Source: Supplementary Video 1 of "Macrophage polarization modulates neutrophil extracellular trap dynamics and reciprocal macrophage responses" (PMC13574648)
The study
The authors culture human blood monocyte-derived macrophages with neutrophils from the same donor, under IFN-γ/LPS (M1-polarizing) or IL-4/IL-13 (M2-polarizing) conditions, and study neutrophil extracellular traps (NETs: DNA released by neutrophils), neutrophil fate and macrophage state.

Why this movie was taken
It is live imaging of a co-culture in which, according to the matching still figure, the polarizing cytokines were given at the same time as the neutrophils. The file has no caption; from file order it is probably the IFN-γ/LPS condition, but this is not certain. Neutrophils are labelled with CellTrace Far Red (red). SYTOX Green in the medium (green) is used to monitor extracellular DNA; it can also stain dead cells. Macrophages carry no label and are seen only in the grey brightfield image. Single merged panel, widefield, 20× objective, 37 °C, one image every 15 min for 14 h (printed clock 00:00 to 14:00). Scale bar 20 µm. One donor.

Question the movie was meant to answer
How do the extracellular DNA signal, the neutrophils and the macrophages behave over time in this co-culture?

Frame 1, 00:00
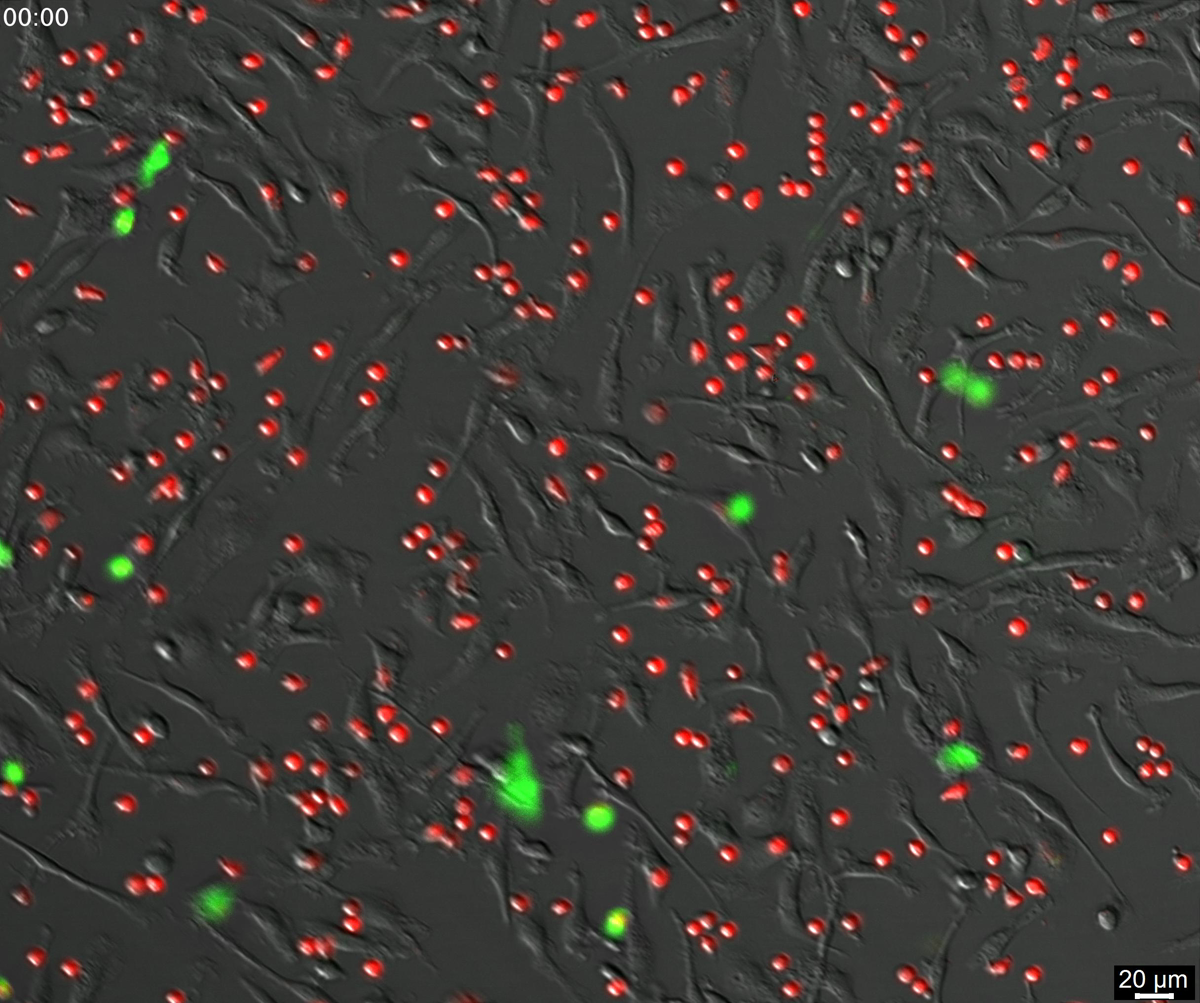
Two phagocytes from one donor share this dish. The monocyte-derived macrophages are long-lived, adherent cells that engulf dying cells and debris. The neutrophils are short-lived and usually enter apoptosis within about a day in culture, although cytokines such as IFN-γ, or LPS, can delay this. A neutrophil can also release its chromatin as a NET, which from other work macrophages and DNases can clear. The experiment asks which of these fates dominates when the polarizing stimulus, probably IFN-γ/LPS here, arrives together with the neutrophils, and how the macrophages respond.

At the start, the neutrophils are mostly intact and dispersed: hundreds of CellTrace-labelled cells exclude SYTOX, most still round, with a minority elongated as if spreading or crawling. The macrophages are spread and largely spindle-shaped, with long processes, and many neutrophils lie on or beside them; contact alone does not show uptake.

Only about a dozen sites stain with SYTOX. Most are compact, which fits dead cells with permeable membranes, and at least one overlaps CellTrace, suggesting a dead neutrophil. One larger, tapering patch could be spilled chromatin, or a dead macrophage. Because these signals are already present, they probably reflect death during preparation or early culture, and they set the baseline for any later DNA release.

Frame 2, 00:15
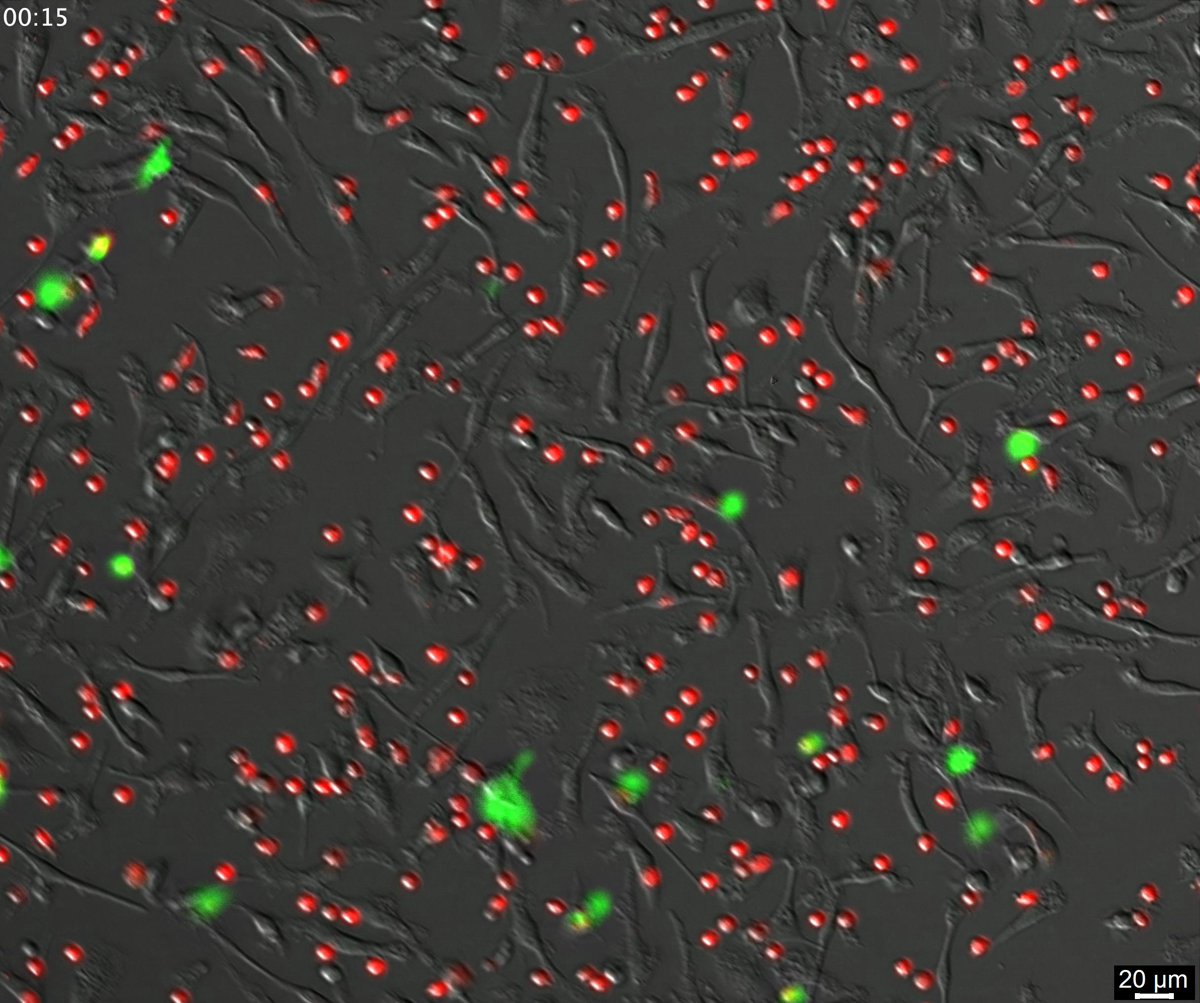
The neutrophils are still overwhelmingly alive and SYTOX-negative, but they have not settled. Most have changed position relative to the macrophages, whose long processes largely stay in place. Elongated neutrophils are probably crawling, which at typical neutrophil speeds could carry a cell many cell lengths in 15 min. But some compact SYTOX-positive bodies have also shifted or been replaced, and dead cells cannot migrate, so loose attachment and medium flow, or pulling by neighbouring cells, probably move some of the round neutrophils too.

Membrane-permeable cells are only slightly more numerous, with several now overlapping CellTrace. This fits a few neutrophils dying, or dead ones drifting into view, rather than a wave of NET release.

The large SYTOX patch stays at its site but has become broader, with a narrow projection. Such a deformable outline slightly favours spilled chromatin, although a collapsing dead macrophage remains possible. Neutrophils flanked it before, so their presence now does not show recruitment.

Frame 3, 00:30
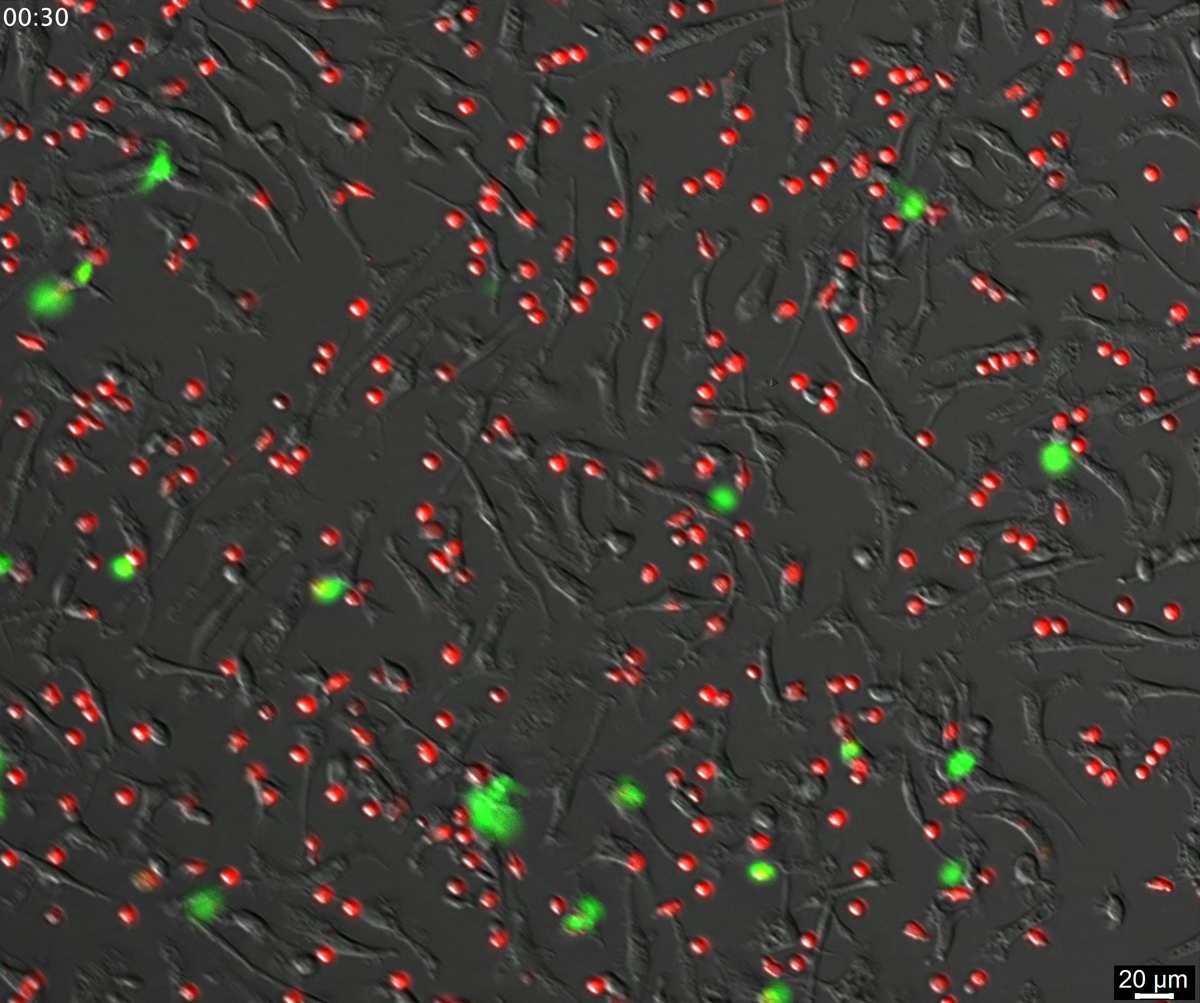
A few more cells have lost membrane integrity, but there is still no wave of DNA release. Two of the newly SYTOX-positive bodies overlap CellTrace, fitting dead neutrophils. A third appears among macrophages and intact neutrophils where there was no signal 15 minutes ago. It is wider than an intact neutrophil and has a faint tail, so it could be a neutrophil with swelling, leaking chromatin, an early NET-like death, but a dying macrophage or a dead cell that drifted in also fits. Its lack of clear CellTrace leaves its identity open.

The large SYTOX patch has changed outline again without clearly expanding, which suggests loose material being reshaped rather than continuing release.

Most neutrophils remain SYTOX-negative and keep rearranging. Four now sit in a row along one macrophage, where several were already nearby, probably held by adhesion to its surface. They remain distinct and round, so this shows contact, not engulfment. The macrophages largely keep their elongated shapes, with no obvious polarization response yet.

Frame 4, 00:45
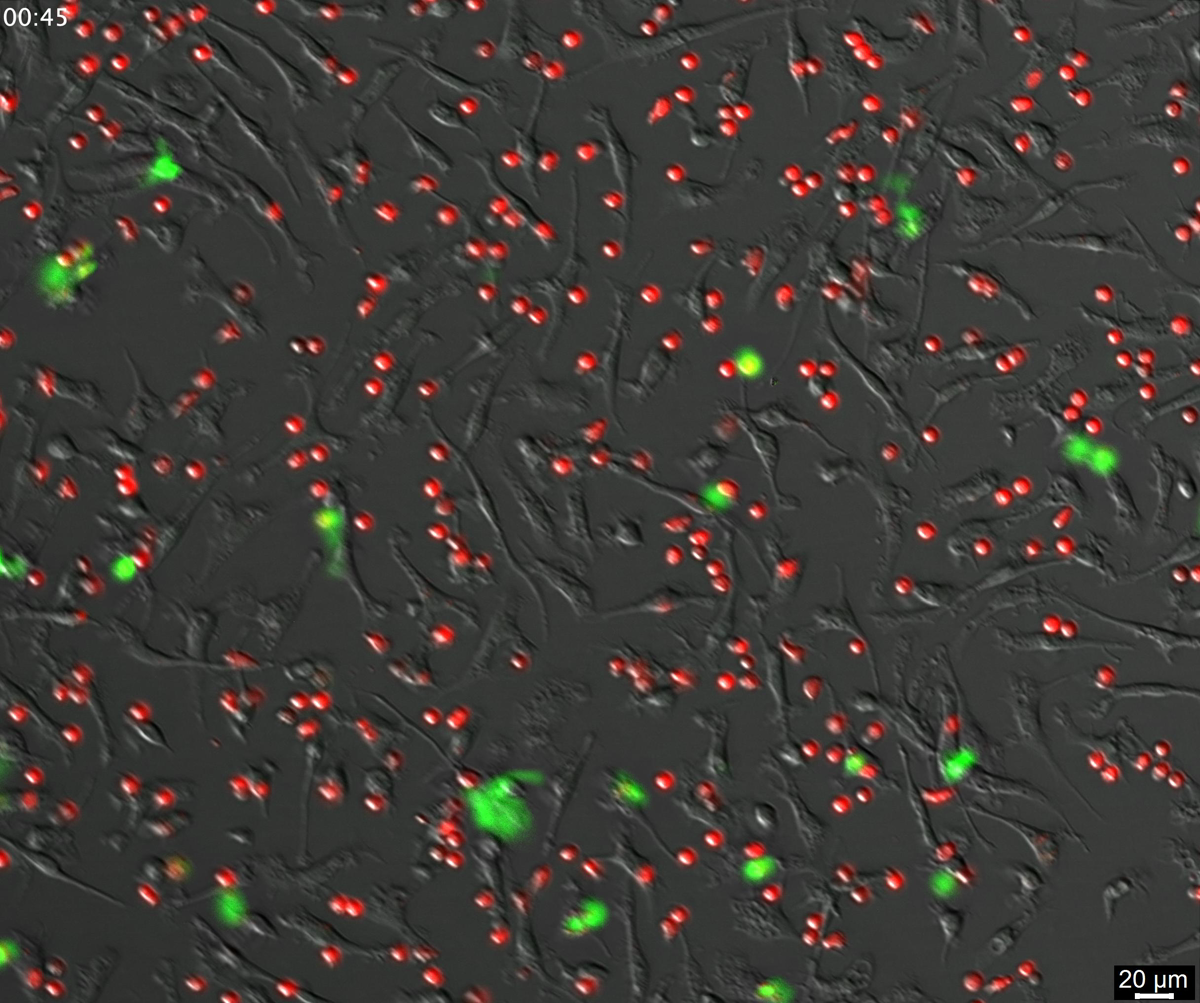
Neutrophils are still dying one at a time, but some of the DNA from cells already dead is losing its compact shape. One round cell newly carries both SYTOX and CellTrace among intact neutrophils. It is probably a neutrophil whose membrane has failed while its body stays in one piece, though a dead cell could have drifted in.

The body with the faint tail seen at 00:30 is now two softer, irregular patches. A CellTrace-overlapping body elsewhere has gained, or drifted in with, a diffuse SYTOX tail, and the large patch again has a side projection. Decondensed chromatin being stretched by flow or by neighbouring cells would explain these shapes, but they do not separate NETosis from leaky necrosis. A round SYTOX body that is now paired could have spread or gained a dead neighbour.

The row of four neutrophils on one macrophage has broken up, so that adhesion was weak or transient. Two others remain on a different macrophage, now pressed together and less round; this is firmer contact or possibly early uptake, but engulfment is not shown.

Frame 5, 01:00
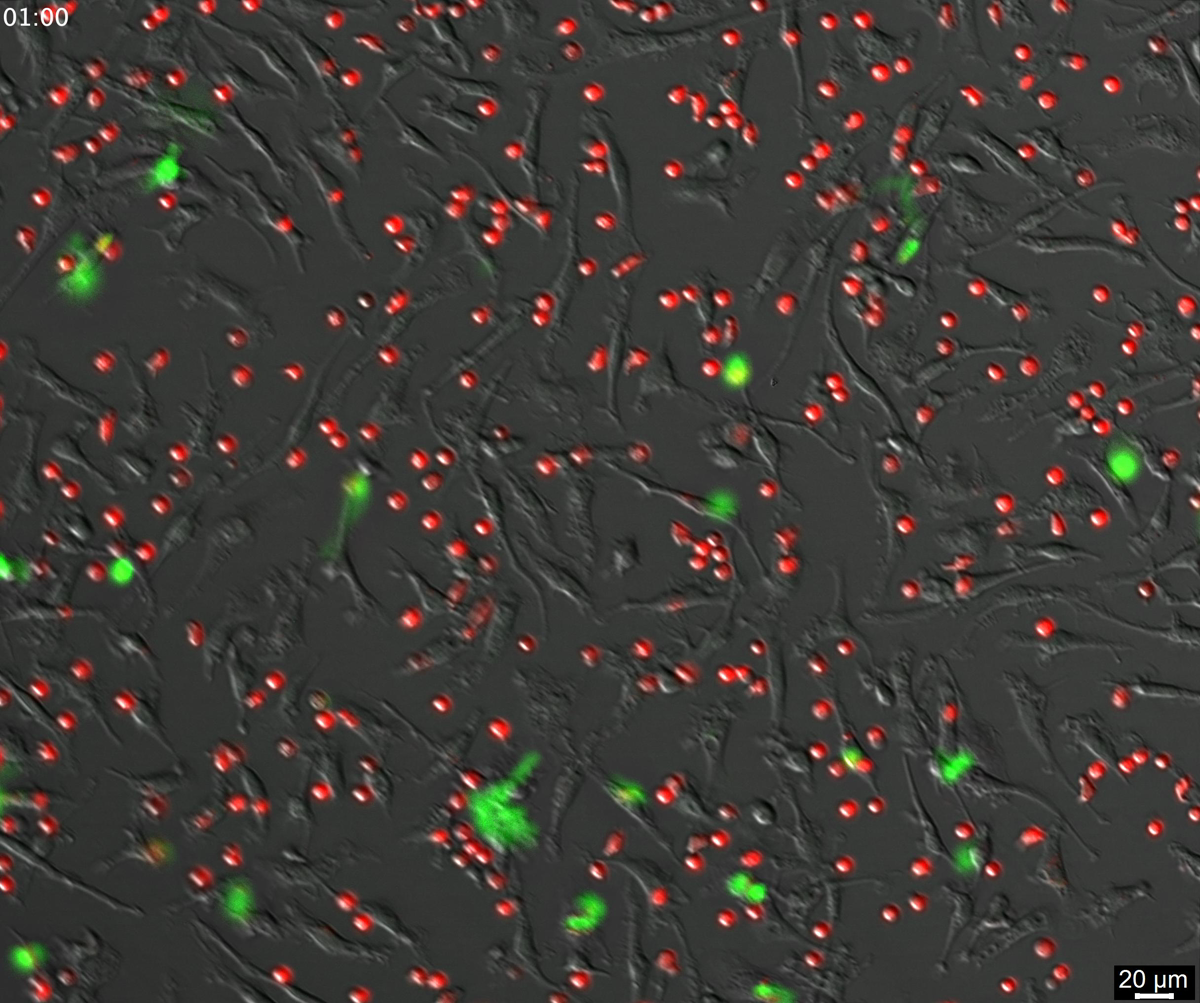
DNA from cells that are already dead is now being drawn into strands, while few new cells die. The large SYTOX patch has become ragged, with a longer projection. The two soft patches beside the macrophages are now a faint, bent strand leading to a compact body, and another tailed body has stretched. This strengthens the case for loose, decondensed chromatin, probably pulled by flow or moving cells, but not for NETosis over leaky necrosis. A new faint streak along macrophage processes may be similar DNA.

The round cell that became SYTOX-positive at 00:45 still carries CellTrace and looks slightly broader, supporting a dead neutrophil. Elsewhere, a CellTrace-labelled cell has left a SYTOX body behind, so overlap alone does not identify the dead cell. The paired SYTOX body is single again, so that pairing did not establish spreading.

Where two neutrophils were pressed together on a macrophage, separate round ones now lie, arguing against uptake there. Several neutrophils border the large patch, perhaps trapped by sticky DNA, but recruitment remains unproven.

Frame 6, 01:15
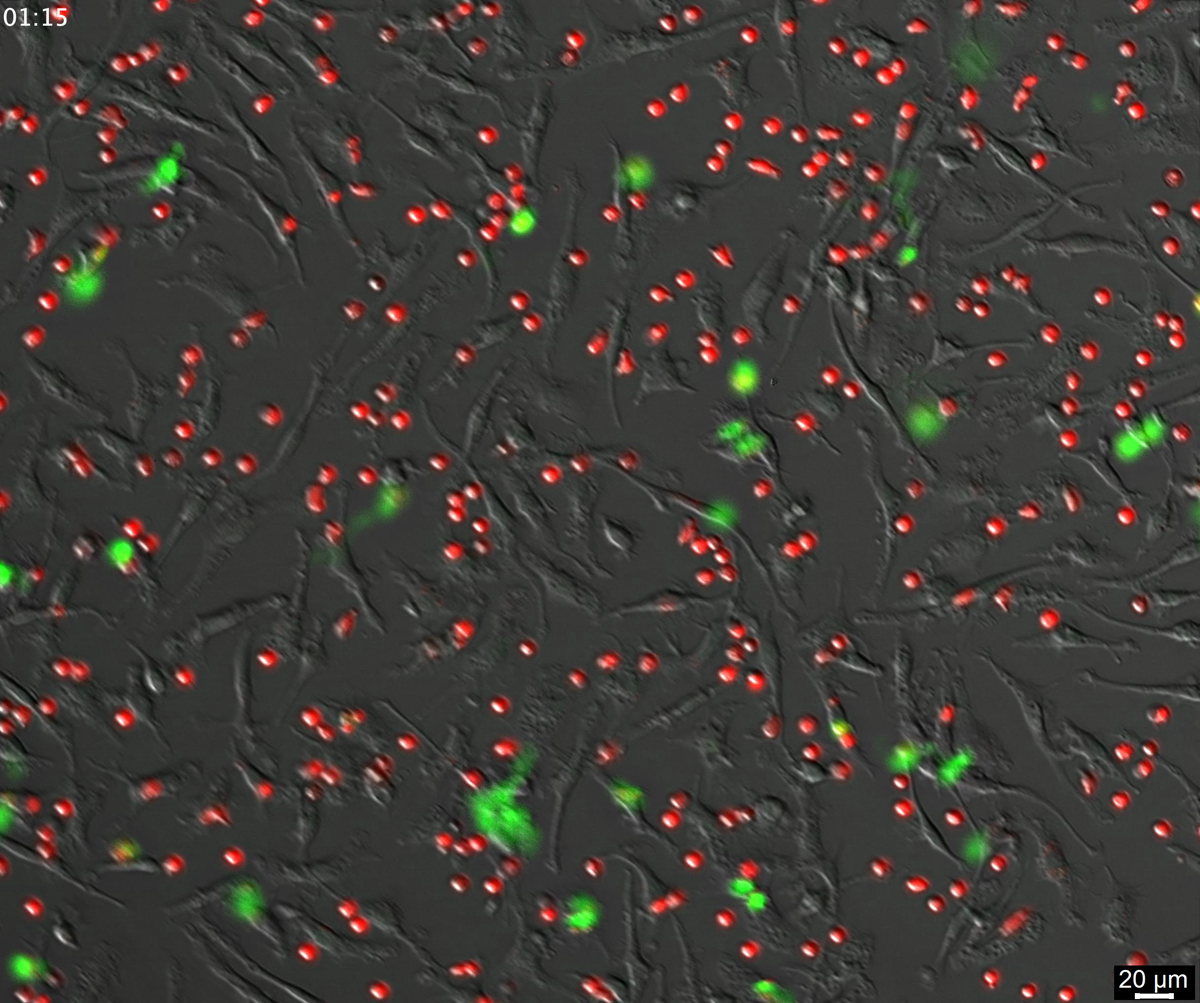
More permeable cells and loose DNA appear over this interval than in earlier ones, though most neutrophils still exclude SYTOX. About half a dozen sites are newly positive, some compact and others diffuse, and at least one overlaps CellTrace. Local death and arrival of floating dead cells probably both contribute, so this is not yet a NET wave.

The most informative site is a lobed SYTOX patch, several neutrophil widths across, beside a macrophage where a dim CellTrace-labelled body lay 15 minutes ago. A neutrophil losing its dye and spilling chromatin would fit, by NETosis or lysis, but so would a dying macrophage or drifted debris. A round SYTOX body nearby is now paired, perhaps only with a dead neighbour.

One tailed body has swung around while its tail still reaches toward the same macrophage processes, suggesting sticky DNA tethered there. The faint streak reported at 01:00 has gone, so it was not stably attached DNA. The macrophages keep their elongated shapes, with no clear uptake.

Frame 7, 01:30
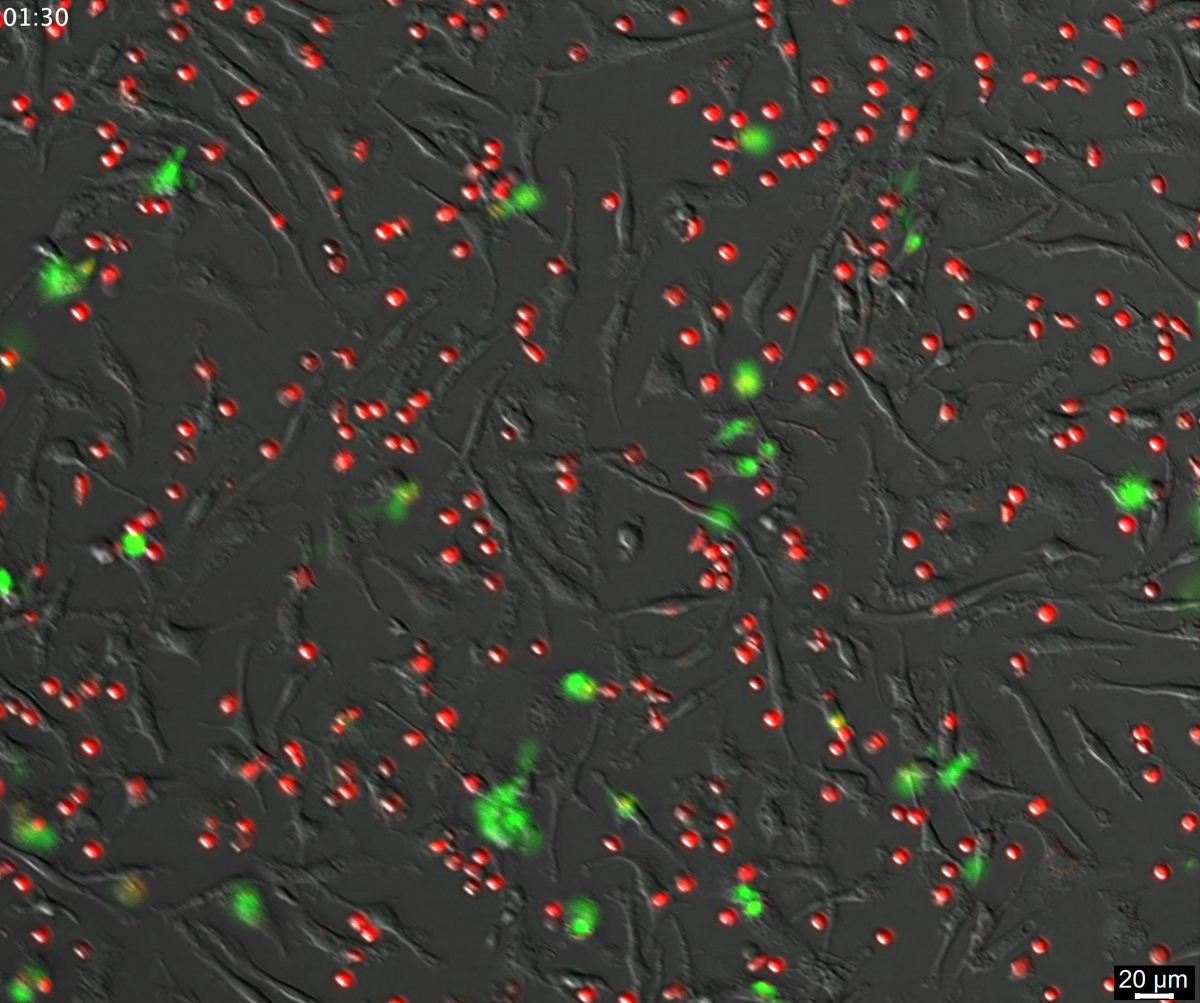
The DNA released beside one macrophage is breaking into separate pieces, while the total SYTOX-positive area in the field hardly changes. The lobed patch from 01:15 is now an elongated fragment and two compact bodies, and the rough macrophage-like outline around them has changed shape. A macrophage may be pulling the DNA apart or starting to take it up, but a dying macrophage breaking up, or dead cells separating, also fits. Because SYTOX does not show whether DNA is inside a cell, this is not evidence of clearance.

Separate SYTOX sites do become more numerous, from about 30 to nearly 40, but fragments like these and newly arrived faint bodies raise the count without more stained area. Several diffuse SYTOX bodies have left their sites and others have appeared elsewhere, so floating dead cells account for part of the increase noted at 01:15. A SYTOX pair has become one broad, fuzzy body near a macrophage process, through merging, loss of one body or chromatin spreading.

By contrast, the large patch and the strand along the macrophage processes persist, supporting sticky DNA held in place. Most neutrophils still exclude SYTOX and keep rearranging.

